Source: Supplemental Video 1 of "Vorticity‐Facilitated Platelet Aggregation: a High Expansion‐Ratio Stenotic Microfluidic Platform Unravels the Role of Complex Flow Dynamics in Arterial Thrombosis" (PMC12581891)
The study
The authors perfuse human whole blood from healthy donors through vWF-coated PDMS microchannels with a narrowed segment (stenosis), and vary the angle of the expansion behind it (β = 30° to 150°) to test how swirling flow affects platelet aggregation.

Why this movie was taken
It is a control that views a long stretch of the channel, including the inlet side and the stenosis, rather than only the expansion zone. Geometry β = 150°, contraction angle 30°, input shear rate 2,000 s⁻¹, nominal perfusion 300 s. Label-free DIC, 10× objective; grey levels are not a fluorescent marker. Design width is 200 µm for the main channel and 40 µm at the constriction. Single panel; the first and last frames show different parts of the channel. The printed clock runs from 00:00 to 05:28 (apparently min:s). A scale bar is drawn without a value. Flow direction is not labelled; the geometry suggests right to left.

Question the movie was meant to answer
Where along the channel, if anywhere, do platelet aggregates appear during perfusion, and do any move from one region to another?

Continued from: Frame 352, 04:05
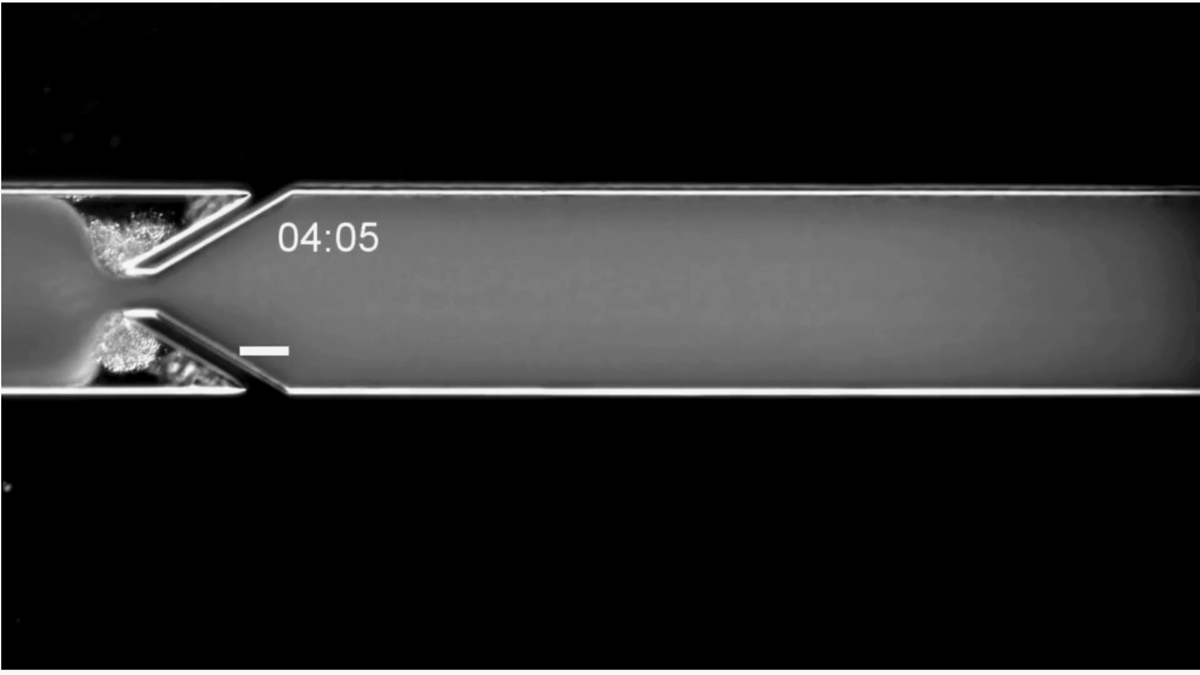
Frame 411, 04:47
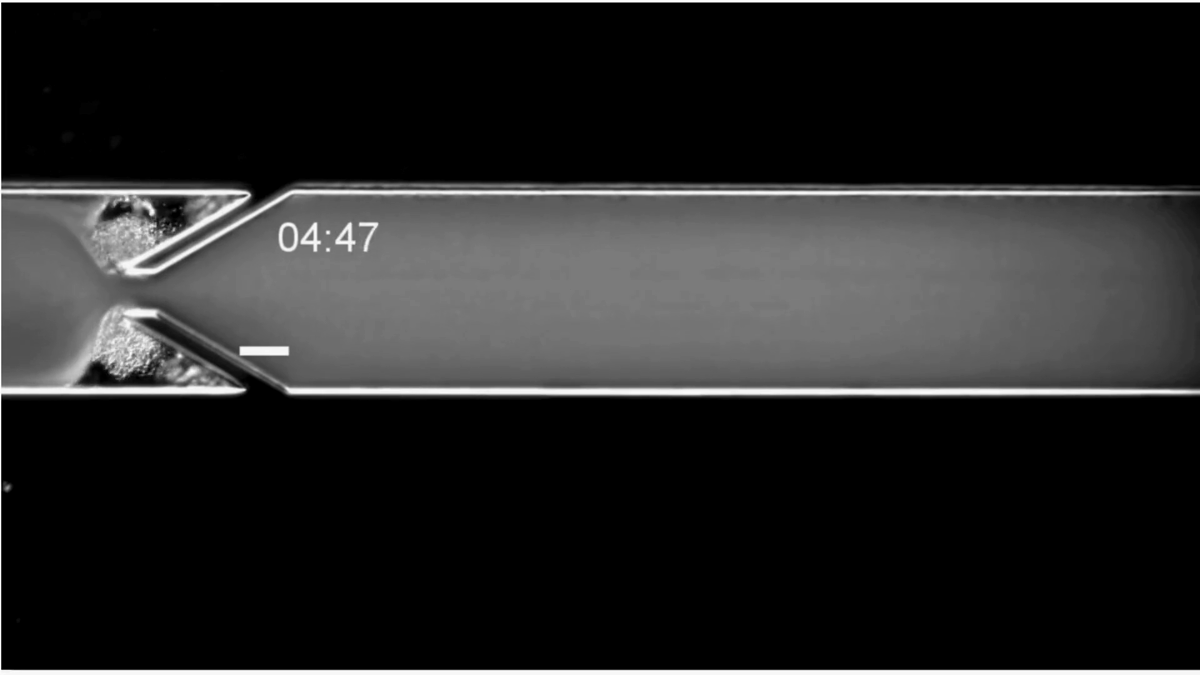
The platelet aggregates keep reshaping on both throat lips, gaining loose material and then losing it. The leading clump first deepens from about 47 to 55 µm by 04:36, and its coarse base spreads back along the throat wall toward the deep-corner granules. It then draws back to about 48 µm by 04:47, so the extra depth does not last. The opposite mound stands tall and ragged by 04:22, is rounder and lower around 04:26 to 04:33, loosens and spreads along the jet edge at 04:36, and is compact again at 04:47, about 47 µm deep, with separate grains scattered behind it. Platelets there are probably tightening a αIIbβ3-linked core, perhaps with actomyosin contraction, while weakly held neighbours detach or rearrange. Reshaping by flow alone could look similar.

A bright arc between the opposite mound and the side wall comes and goes, and at 04:47 it curves around a dark core. This suggests a small residual eddy, so the gap is less sealed than I proposed at 04:05. A pale fringe beyond that mound also fluctuates, probably a cell-poor layer along the jet.

The contraction stays clear, the throat stays open, and the inlet wall still carries only fine specks. No transfer from upstream is visible.

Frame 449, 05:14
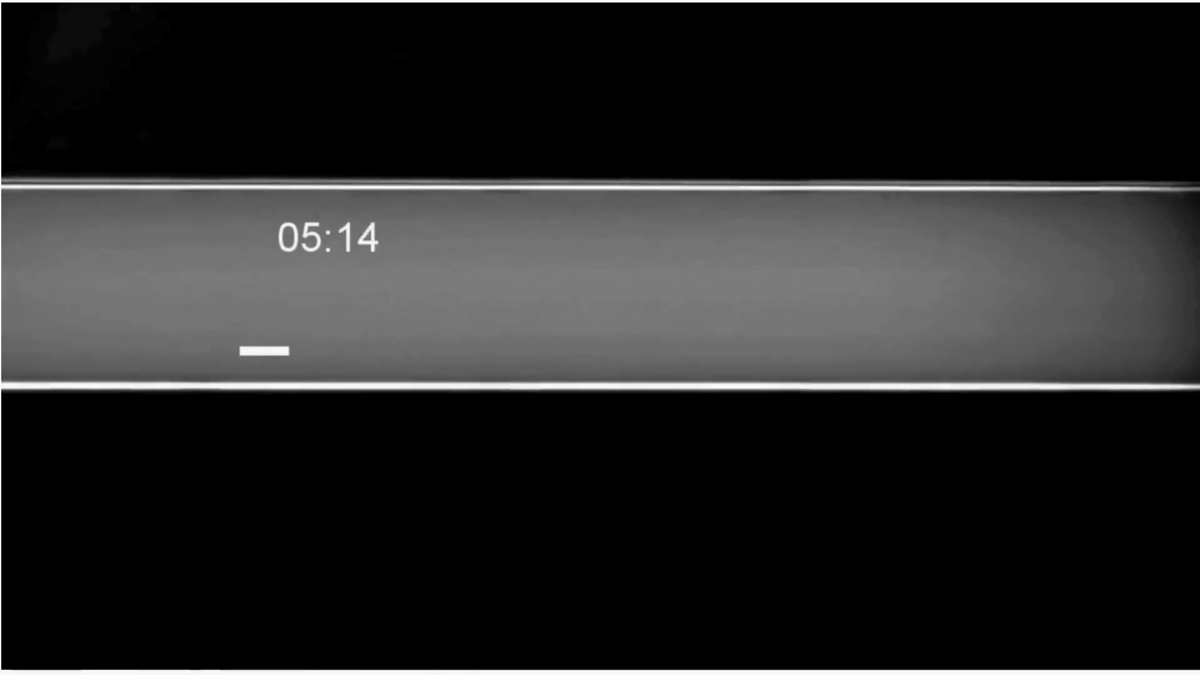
The platelet aggregates stay anchored at both throat lips through 05:11; at 05:12 the view starts moving to a straight stretch of channel. Their absence at 05:14 is therefore not embolization, since the throat itself has left the field. The contraction slides out on the expansion side, so this stretch lies on the contraction side of the throat, upstream if flow runs as the geometry suggests. Its blood looks uniform and its walls carry no large aggregate, so vWF coating alone has not produced large thrombi there.

Before the move, the leading clump largely holds its size. The opposite mound loosens and spreads to about 51 µm deep by 05:00, then is compact again and only 43 µm deep by 05:04, probably because weakly linked outer platelets shift or detach around a firmer αIIbβ3-linked core. No departing fragment can be followed.

From about 05:04 streaky material curls into the gap between the leading clump and the side wall. It becomes a bulky pale mass on the jet side at 05:07 and thins by 05:10, so that gap is not fully sealed either: cells or loose aggregate can still enter from the jet edge. By now fine fixed specks dot the inlet wall near the contraction on the opposite pocket's side, probably small platelet deposits that slowly accumulated. No transfer from upstream is visible.

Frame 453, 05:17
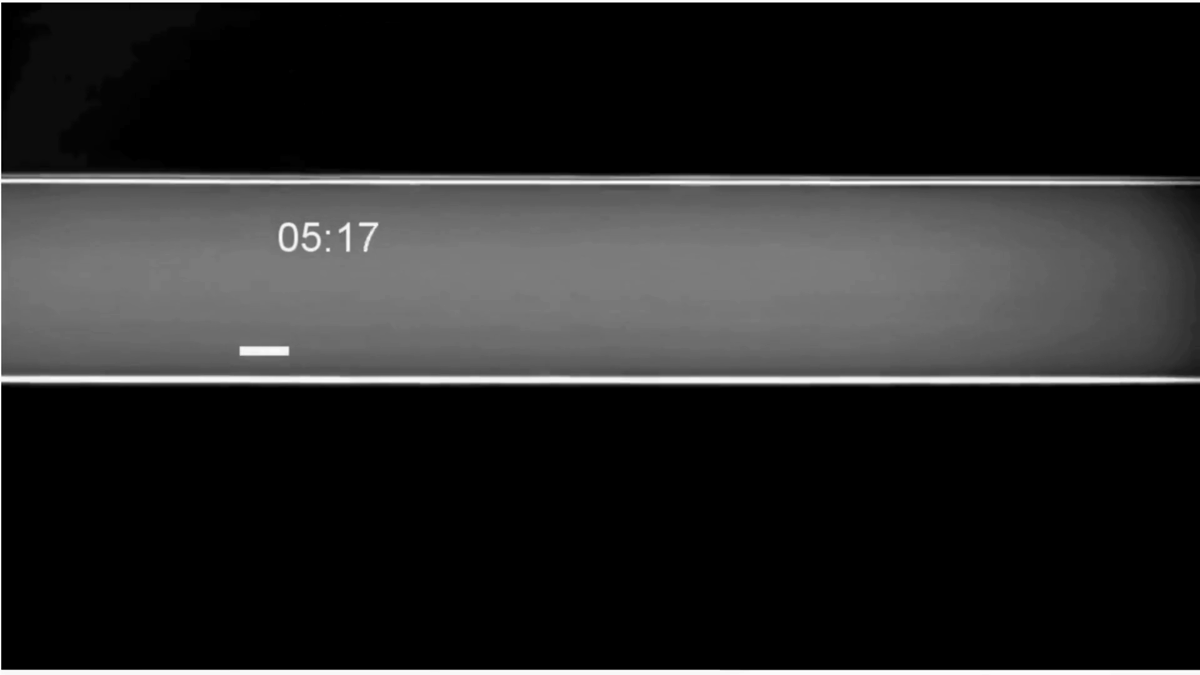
Blood keeps filling this straight stretch without building any large platelet aggregate on its walls. The lumen stays evenly grey from 05:14 to 05:17. The two walls shift together, so the view is still being scanned along a slightly tilted channel, and the wall seen may cover more than one field. Both wall edges look smooth, but the fine specks seen near the contraction blurred out as soon as the view moved, so this smoothness cannot exclude small deposits. The darker end of the lumen stays fixed in the view, which fits uneven illumination better than gathered red cells.

This supports the idea that vWF coating and roughly the input shear are not enough for large thrombi within this perfusion time. Growth at the throat lips probably needed the added high shear, deceleration and recirculation. Scattered platelets or a thin layer would still escape detection here. No clump crosses the view, but flow is too fast between frames to rule out passing emboli.

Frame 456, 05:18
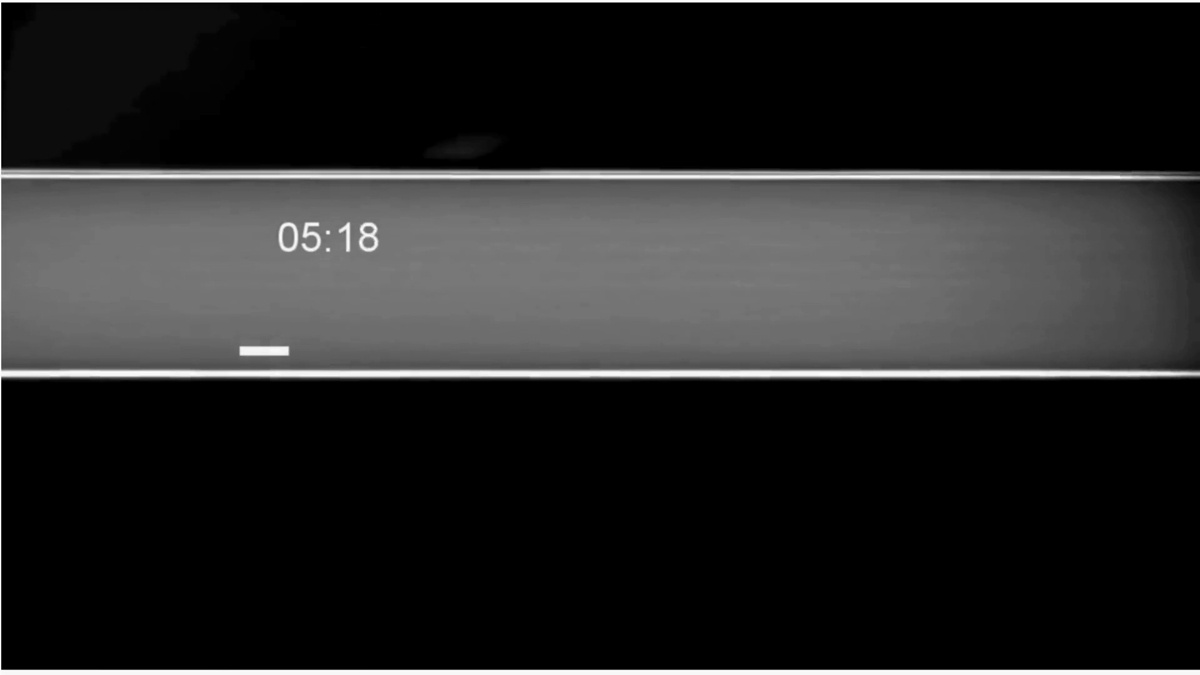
The blood-filled channel still shows no large platelet aggregate, and this now holds over a longer length of vWF-coated wall. A faint mark in the PDMS just outside the lumen slides about a third of a field toward the expansion side within roughly a second. Because it lies outside the blood, it cannot be an embolus. Its motion shows that the view is travelling the other way, upstream if flow runs as the geometry suggests, so the scan along the contraction side is continuing.

New wall keeps entering the view without any large deposit, though its smooth look may partly be motion blur. The lumen shows only faint streaks along its axis, probably fast-moving red cells. Platelets here meet vWF without the throat's added shear or the recirculation behind it, and they probably do not build large thrombi. Single adherent platelets, fine deposits and fast-passing emboli would still be missed.

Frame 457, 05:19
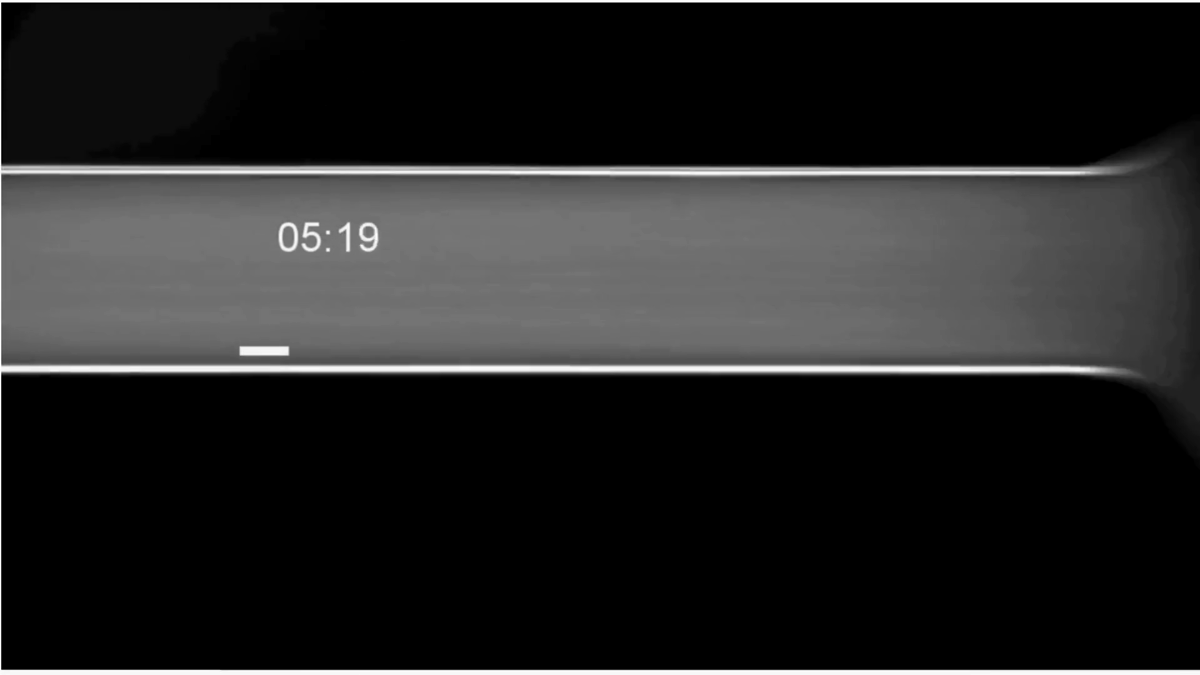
Blood is probably entering the channel here: the parallel walls flare outward into a wider mouth that was not in view a second ago. The view has been moving away from the contraction and throat, so this is most likely the inlet. Flow direction is still inferred from the geometry.

Platelets in the mouth should meet lower shear than in the channel, with vWF less stretched. If flow runs as inferred, blood also gathers speed into a narrowing passage, whereas behind the throat it slows and separates. Little platelet capture would be expected, and the straight walls up to the curved corners carry no visible aggregate. The hazy fringe outside the corners is probably flared wall, defocused or blurred by the moving view, not deposit.

The mouth itself is too dark to exclude material there. So far, nothing here looks like an upstream source for the throat-lip aggregates, though small or fast-passing emboli would be missed.

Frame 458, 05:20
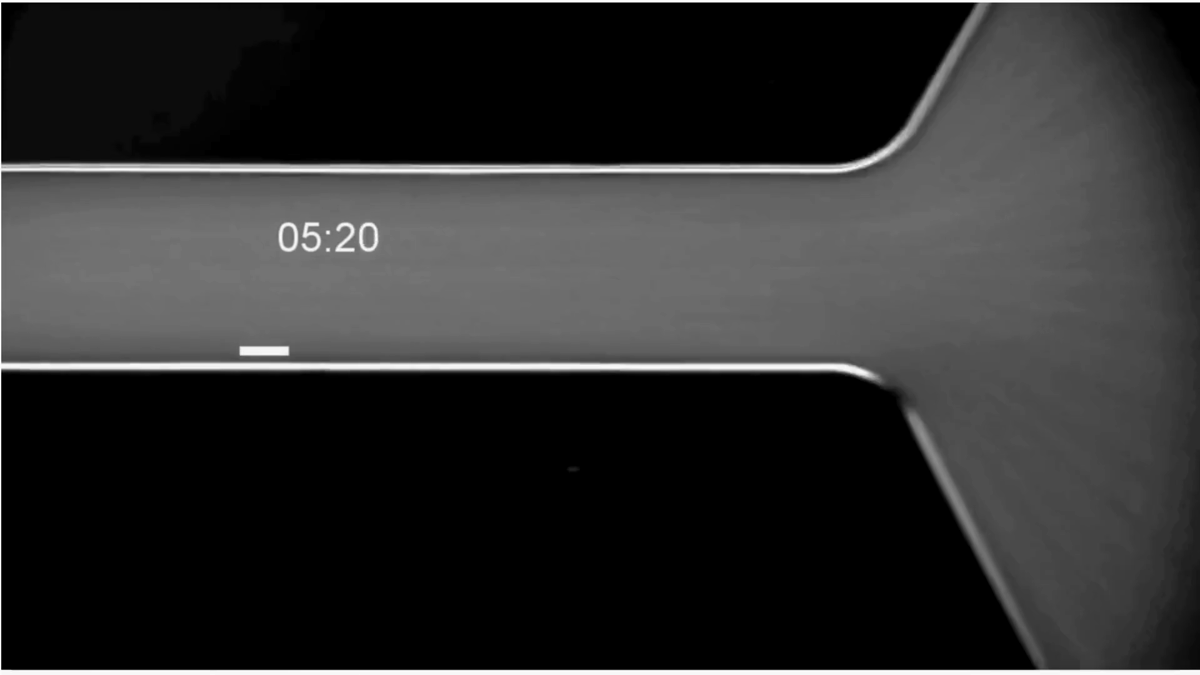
Blood in the wide mouth appears to be converging on the channel entrance as an orderly stream, with no sign of the recirculation seen behind the throat. As the scan continues, faint streaks, probably aligned red cells, fan across the mouth and follow the sloping walls up to the rounded corners. Streaks alone cannot give direction, but an even fan with no eddies at the corners fits inflow better than a separating jet, supporting the inlet reading.

Both corners and the exposed flared walls carry no visible aggregate, so the mouth I called too dark at 05:19 now looks clear over most of its visible area; the darkness stayed at the field's edge, as uneven illumination would. A short break in one corner's bright outline probably reflects DIC contrast changing with wall angle, although a small deposit cannot be excluded.

Platelets here probably meet low shear and are not retained by eddies, so lasting capture is unlikely. No upstream source for the throat-lip aggregates is visible.

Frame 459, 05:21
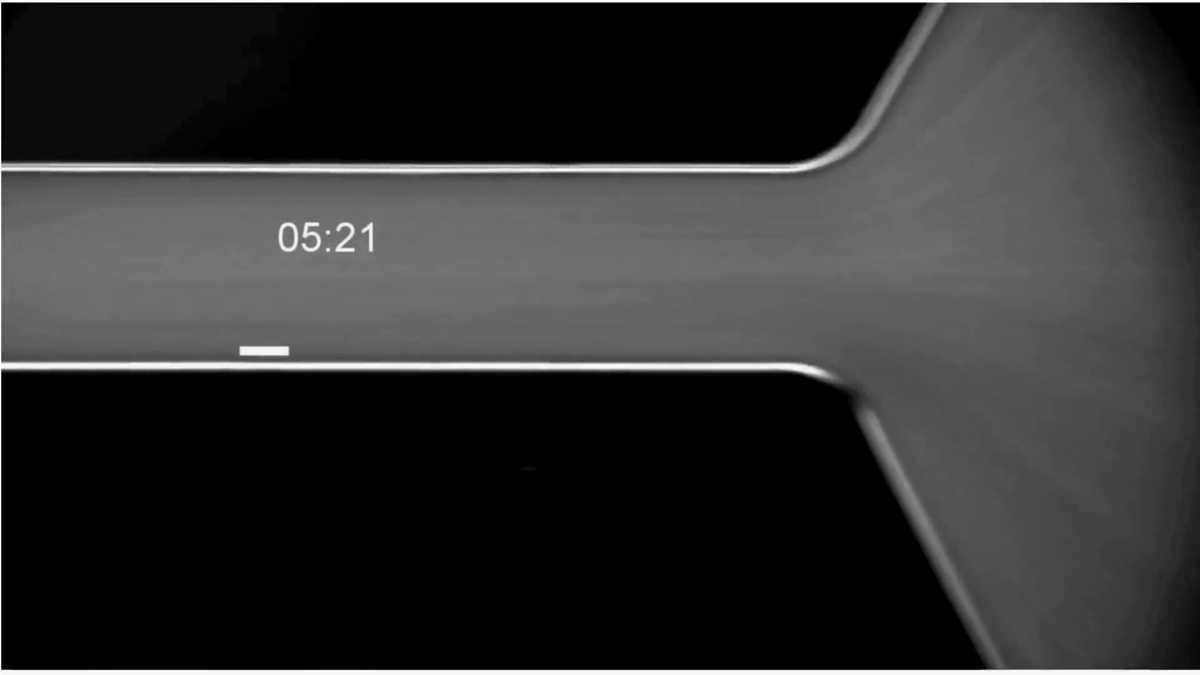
Blood keeps streaming smoothly between the wide mouth and the straight channel, and the platelets have still built no visible aggregate at the entrance. The view advances only slightly, exposing a little more of the mouth, where faint streaks, probably aligned red cells, still fan out evenly and merge into lines running along the channel. No closed or circling bands appear beside the corners, so this region still lacks the recirculation that accompanied aggregation behind the throat.

The break in one corner's bright outline moves with the wall and keeps its shape. It is therefore fixed to the wall rather than passing material, and its smooth ends fit DIC contrast changing along the curve, though a thin deposit cannot be ruled out. A darker zone in the blood beside that corner is a little more distinct, but it has no grain or sharp edge. It is more likely shading or a local difference in cell density than a thrombus.

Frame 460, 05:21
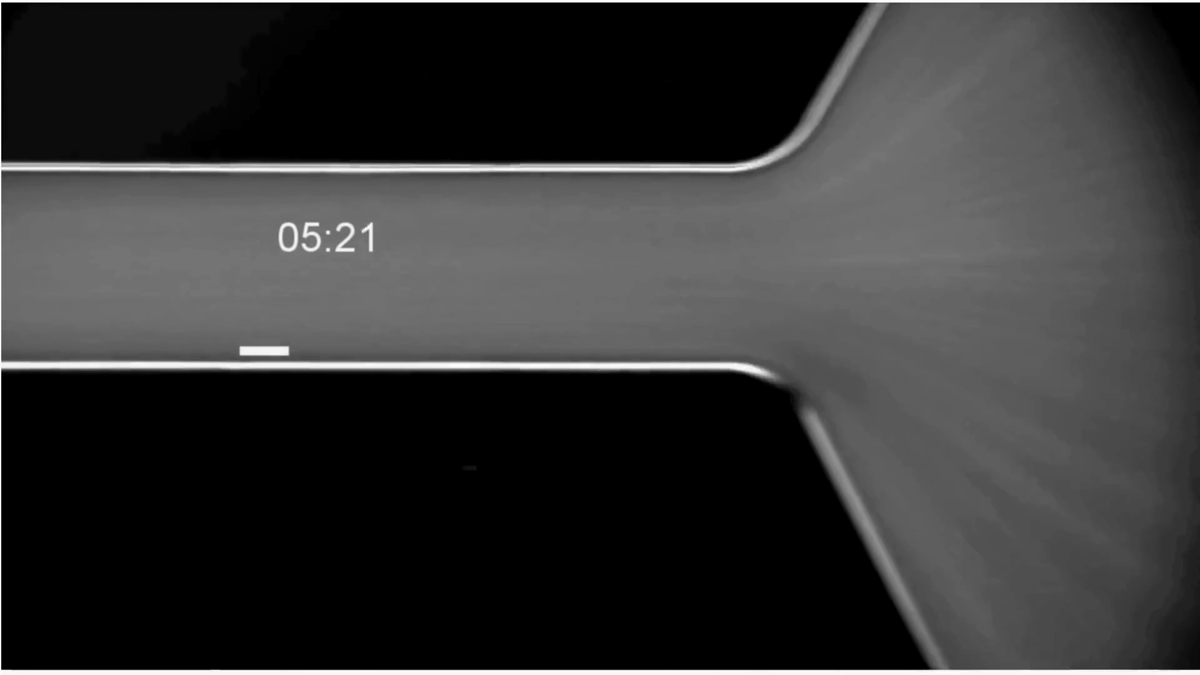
Red cells are probably being drawn into converging lanes as blood enters the channel, and platelets still form no visible aggregate at the entrance. Within the same clock second, faint streaks across the mouth become clearer and spread like spokes from the channel opening. They stay straight or gently curved, with no closed bands at either corner, so there is still no sign of the recirculation seen behind the throat. Alternating paler and darker lanes may reflect uneven red-cell density, although sharper encoding of the frame could also make them stand out.

The darker zone beside one corner moves with the wall as the view advances, so uneven illumination of the field, which I favoured as shading, now looks less likely. It remains diffuse and grainless and merges into the lanes, fitting a local difference in cell density or DIC shading at the curved wall better than a platelet deposit. The newly exposed flared walls are smooth, and no upstream aggregate source is visible.

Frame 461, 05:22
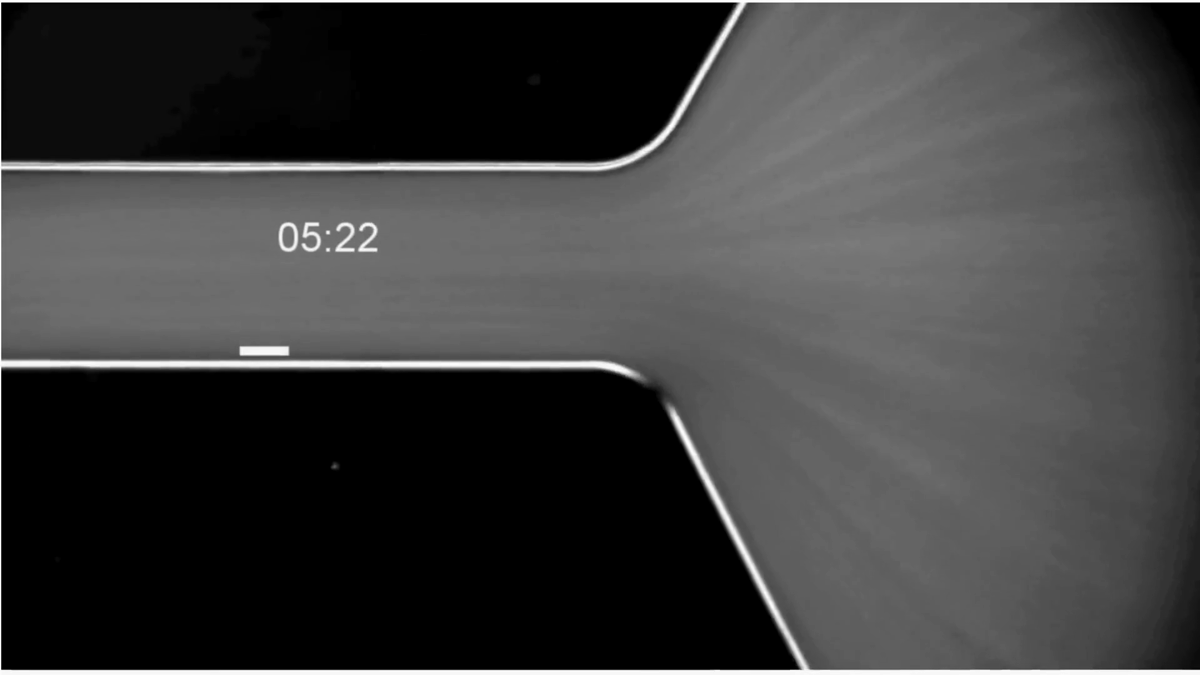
Blood keeps passing through the entrance in steady, laminar lanes, and platelets still form no visible aggregate on its walls. As the scan exposes more of the mouth, pale and dark streaks radiate across it and narrow into the channel opening. This pattern fits red cells following converging streamlines at uneven density. No lane closes into a loop beside either corner, so cells and agonists are probably not being retained as they were behind the throat.

The flared walls are now thin, smooth lines, so their earlier hazy fringe was more likely blur from the moving view than defocus, and it was not a deposit. The break at one corner keeps its place and smooth ends, favouring DIC contrast on the curve. The dark zone beside it now grades into a lane leading into the mouth, which favours a difference in cell density over a thrombus. Single platelets and fast-passing emboli remain undetectable.

